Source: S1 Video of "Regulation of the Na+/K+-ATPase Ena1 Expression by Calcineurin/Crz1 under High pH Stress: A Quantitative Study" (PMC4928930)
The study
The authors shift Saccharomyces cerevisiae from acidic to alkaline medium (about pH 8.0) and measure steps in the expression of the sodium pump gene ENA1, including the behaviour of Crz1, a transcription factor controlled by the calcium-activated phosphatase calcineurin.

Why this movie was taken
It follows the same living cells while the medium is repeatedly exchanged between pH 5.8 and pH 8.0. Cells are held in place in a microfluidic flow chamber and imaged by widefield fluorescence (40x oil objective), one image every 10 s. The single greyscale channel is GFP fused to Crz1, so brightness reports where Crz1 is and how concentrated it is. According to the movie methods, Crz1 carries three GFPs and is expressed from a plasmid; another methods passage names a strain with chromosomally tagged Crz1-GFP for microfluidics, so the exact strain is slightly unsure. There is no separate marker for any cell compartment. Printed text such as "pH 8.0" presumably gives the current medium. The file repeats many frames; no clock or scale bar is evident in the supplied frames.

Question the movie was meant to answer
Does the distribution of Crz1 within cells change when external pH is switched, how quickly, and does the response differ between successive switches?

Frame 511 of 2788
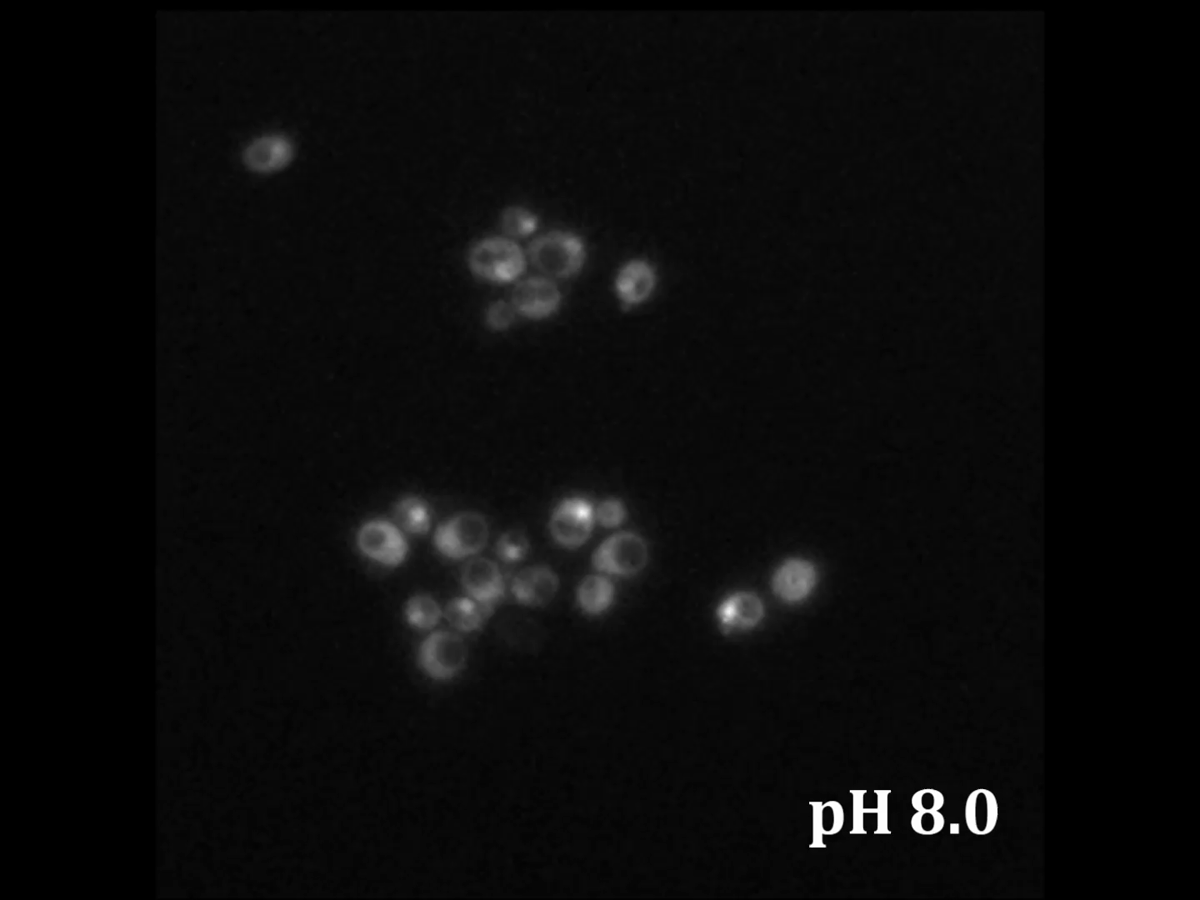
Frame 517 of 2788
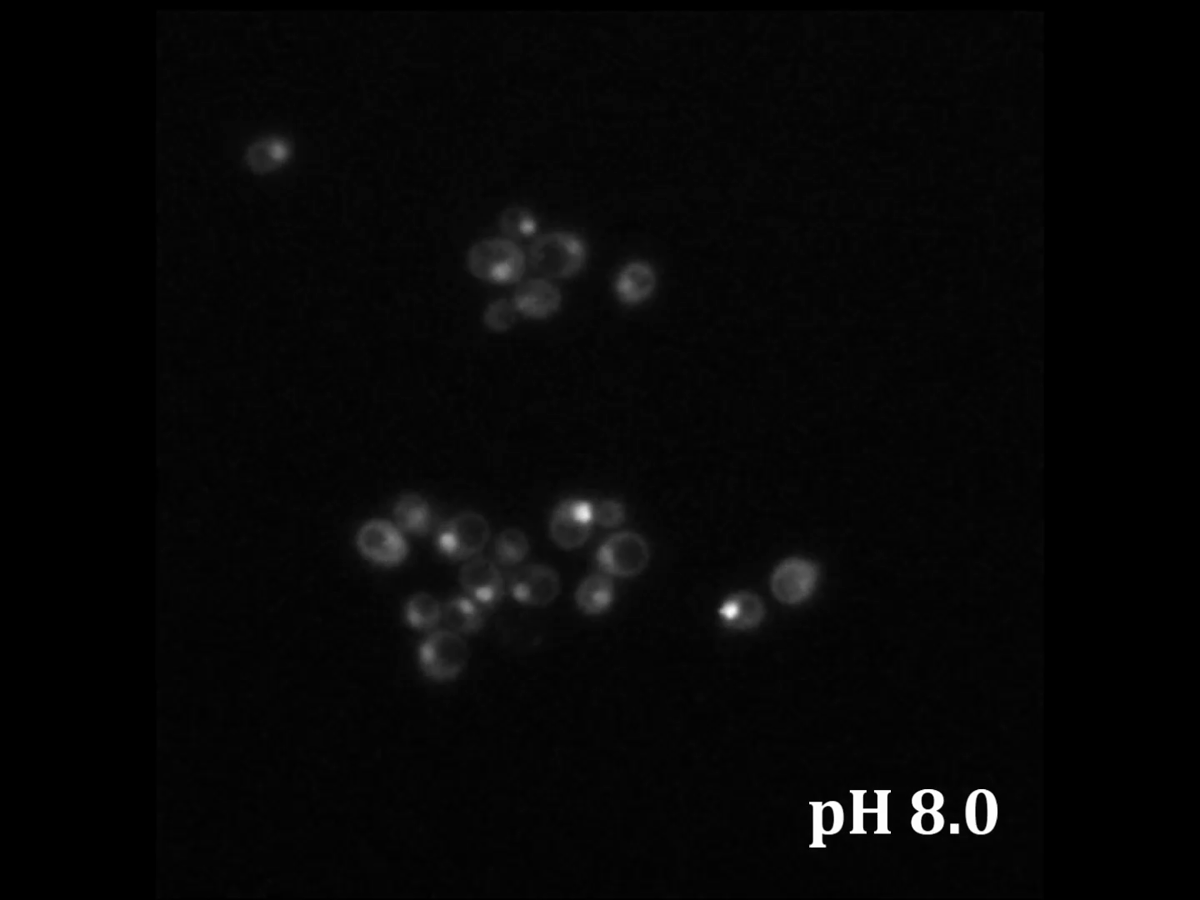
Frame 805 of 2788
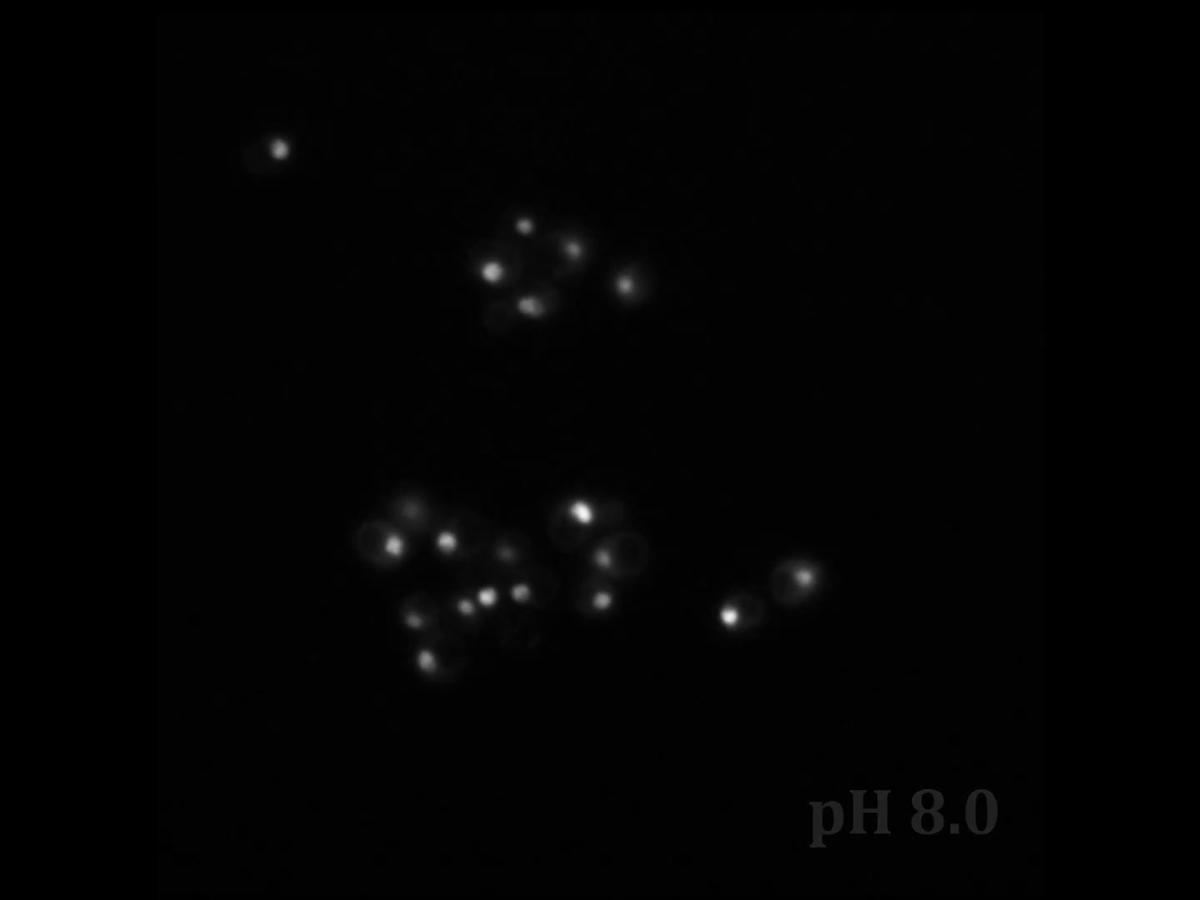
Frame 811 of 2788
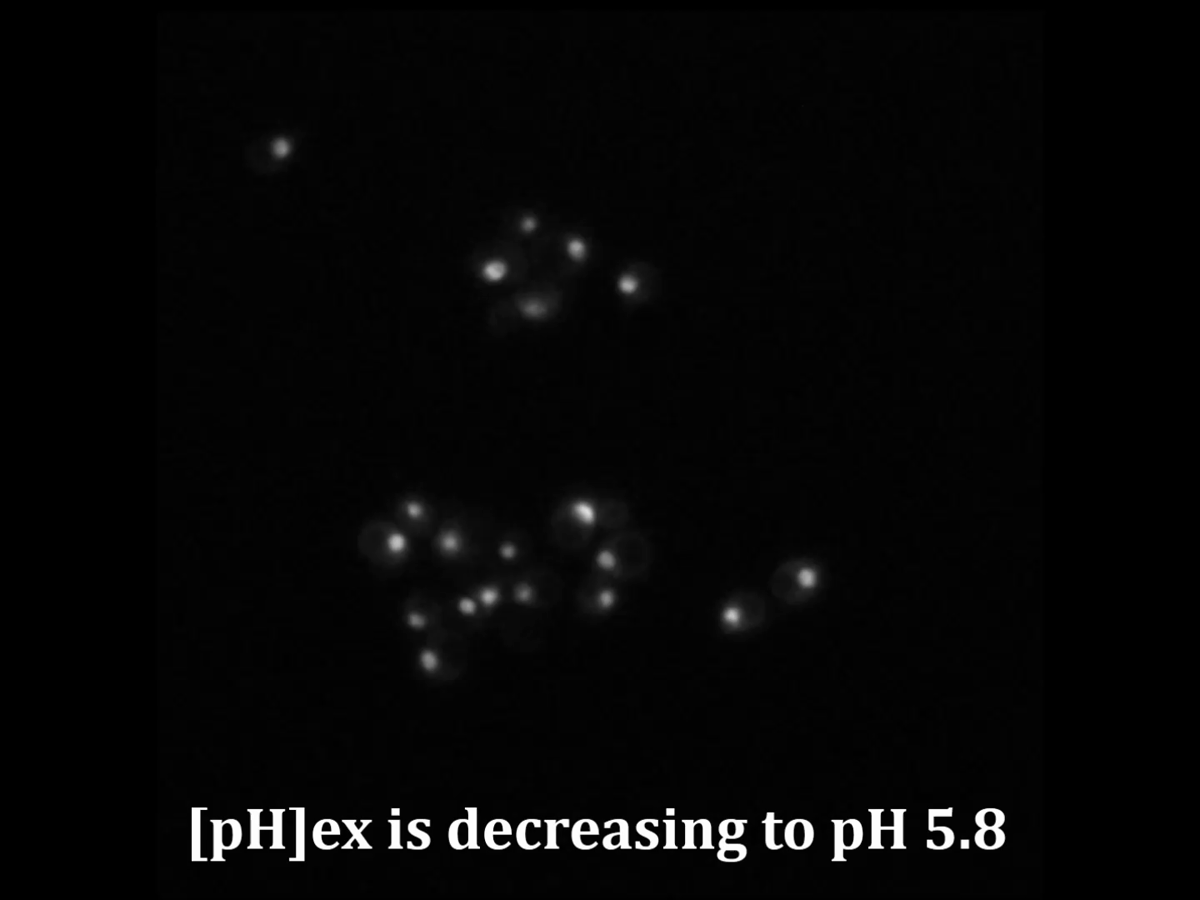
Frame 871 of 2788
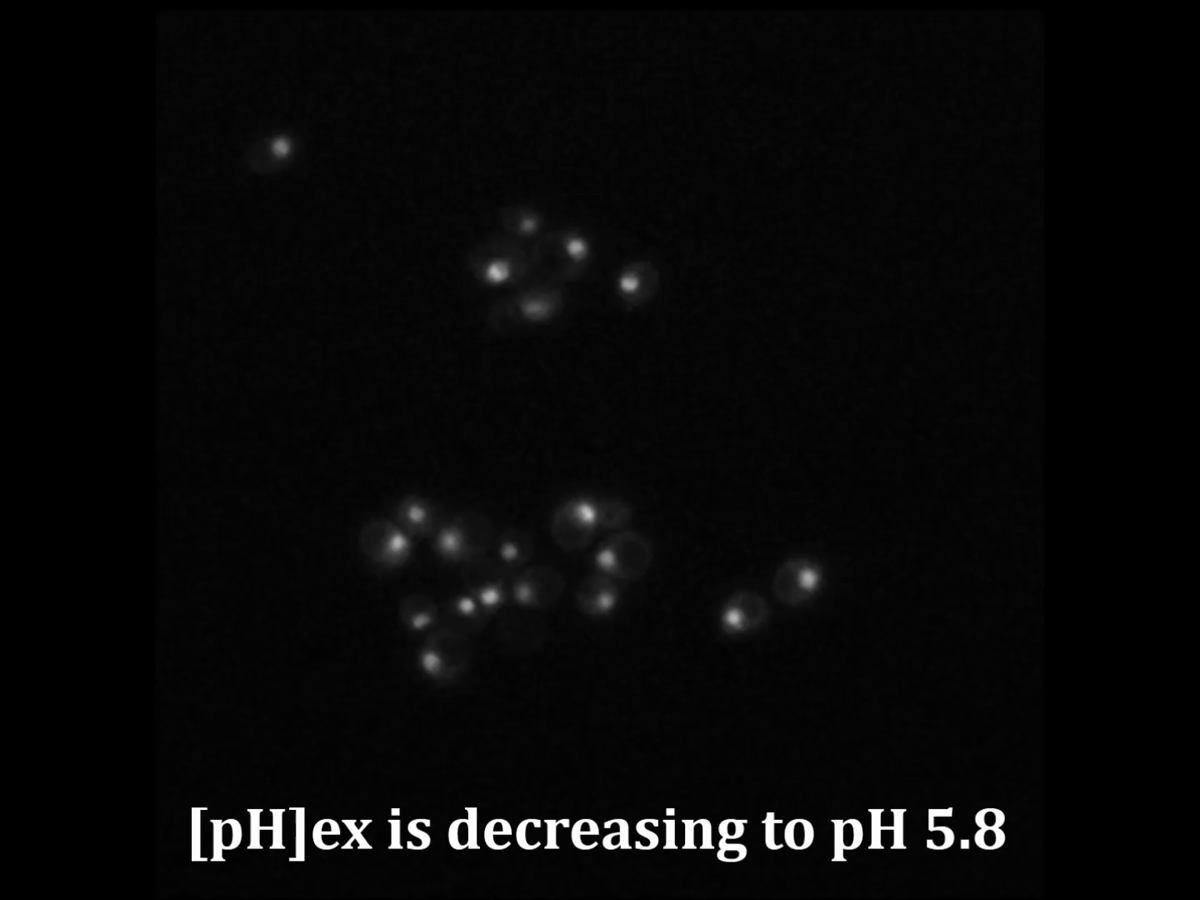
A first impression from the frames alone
Import is faster after the first exposure, and a near-matched focal view supports this. About 18 images after the label, the notes count 3, 19 and 20 cells with clear foci. The weak point is that images from about 311 to 515 sit in a different focal view, which hid nuclei in the first exposure. The single image at 1513 looks like that view (brighter background, halo at the lower edge of the early-patch cell). It lies at a similar delay after its label as 511 and still shows many more foci. Images at 552 and 1553, both in the usual view, point the same way. Inference: residual calcium, partly dephosphorylated Crz1, light stress or faster medium arrival. Whether 1513 is truly the same plane, or correctly placed in the sequence, is not certain.

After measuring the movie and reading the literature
Crz1 reaches nuclei earlier on later alkaline exposures
In one movie of 20 measurable yeast cells, the stress factor Crz1 reached half of its nuclear build-up sooner after the second alkaline label than after the first in 16-17 of 20 cells, without a detectable gain in speed, and why the first response started late could not be tested.

The deciding test cannot be run: nothing in the movie shows when alkaline medium first reached the cells. There is no dye, no control movie, and a focus and gain jump coincides with the first label. What follows is a difference in timing in one run, not a demonstrated memory.

When yeast meet alkaline medium, calcineurin dephosphorylates Crz1, which enters the nucleus. The first reader saw this happen faster in later exposures. I measured nuclear over cytoplasmic signal in the 20 cells with a visible nucleus. At matched delays and in a similar focal view (506 vs 1506), a threefold ratio was passed in 1 cell against 17; in the usual view (516 vs 1516), 9 against 17. Half-rise came earlier in exposure 2 in 16 of 20 cells after correcting for the view, and excluding the odd focal block left a 48-frame lead, about five images. The image at 1506 is very probably in order. A different one, at 2286, is misplaced.

'Faster' is less secure than 'earlier'. For exposure 2 the rise was not detectably quicker: it was shorter in only 6 of 16 scorable cells, and the best time-stretch was 1.05, with an interval of 0.77 to 1.35. Differences of about a third remain possible. For exposure 3 a stretch fits better than a simple delay in some metrics, so a quicker third rise is not excluded, though its raised baseline confounds the scaling.

Crz1 also fails to reset fully. The starting level was higher before exposure 2 in 19 of 20 cells and before exposure 3 in all 20. This inflates fixed-threshold counts, but is not everything: low-baseline cells still lead in 8 of 11 (corrected, p=0.083) to 13 of 15 (p=0.01), depending on the metric.

The cause is inferred. Late medium arrival, or a loosely placed label, at the first switch plus the head start is the likeliest (about 60%): after a single shift in the authors' Fig 2A most cells are nuclear by one minute, whereas here the first half-rise takes several. Later exposures are also slower than Fig 2A, which weakens this. True priming is about 20%. Blue light activates Crz1 (PMC3546054), but the ratio was flat before the first switch and still falling late in both rests.

The nearest paper is the source itself, which says Crz1 'returned quickly' with 'no signal of refractory period'. Its Figs 2, 3 and 5 and both supplements show no repeated exposure. What is left as new is the earlier half-rise and the incomplete reset. A medium dye and an equally illuminated late first exposure would decide between the explanations.

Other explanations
1. Priming that shortens the lag (residual calcium, partly dephosphorylated Crz1). For: lag in low-baseline cells in most metrics. Against: one run, arrival unknown, corrected log test not significant (8/11). About 20%; mechanism untested.
2. Faster import as a rate. Exposure 2: not seen (corrected rise shorter in only 6/16 cells, stretch 1.05, 0.77-1.35). Exposure 3: stretch fits favour it in some metrics, but a raised, partly nuclear baseline confounds the scaling. About 10%.
3. Blue light: drives Crz1 nuclear through calcineurin after 10-20 min at the highest power tested (PMC3546054). For: baselines rise across the movie; 3 of 20 cells gain 0.2 or more late in a rest (one in rest 1, two in rest 2). Against: median flat before switch 1 (-0.02), falling late in rests (-0.07, -0.39). About 10% as main cause; may add to baseline.
4. Focal view: contributes (jump of +0.52 at 511/516) but the 48-frame shift survives with the block excluded.
5. Misplaced 1506: unlikely from a check, though one other image is misplaced.
6. Nonlinear display scaling: gain cancels in ratios; nonlinearity not excluded.

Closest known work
PMC4928930 (opened): nearest; same movie, reports quick return and no refractory period. Left as new: half-rise earlier in exposure 2 in 16/20 cells, and incomplete reset in 19/20. PMC3546054 (opened): blue light sends Crz1 to the nucleus via calcineurin; no pH switching. PMC6627694 (opened): two osmotic pulses in microfluidics, second promoter response usually reduced; other pathway, other readout, opposite direction. PMC6385971 (abstract only): calcium bursts precede Crz1 pulses at constant calcium. PMC4992276 (abstract only): Crz1 binding after one high-pH shift. Searches found no comparison of Crz1 import across repeated alkaline exposures; only open papers, titles and abstracts were searched.

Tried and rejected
Against my reading: (a) one view-corrected onset test gave no lag (13/20, p=0.41) and rise of +1 log2 unit was weak (13/19, p=0.066); requiring a true crossing gave 12/16 (p=0.029). (b) The low-baseline corrected test is not significant (8/11, p=0.083). (c) Exposure 3 fits a stretch better than a pure shift, so 'same rate' is withdrawn for it. (d) Equality of rate in exposure 2 is not proven; the interval is wide. (e) Exposure 1 vs 3 per cell: only 2-4 scorable cells with the correct baseline; earlier 18/20 counts used a baseline taken after the label or affected by the displaced image. (f) Apparent slower exposure 2 rise (raw p=0.02-0.13) went after correction. (g) Background over cell signal could not time arrival at switch 1. (h) My first report called the finding an artefact; that cause is untested, so the label is withdrawn. A check ran out of memory and was redone in a check.

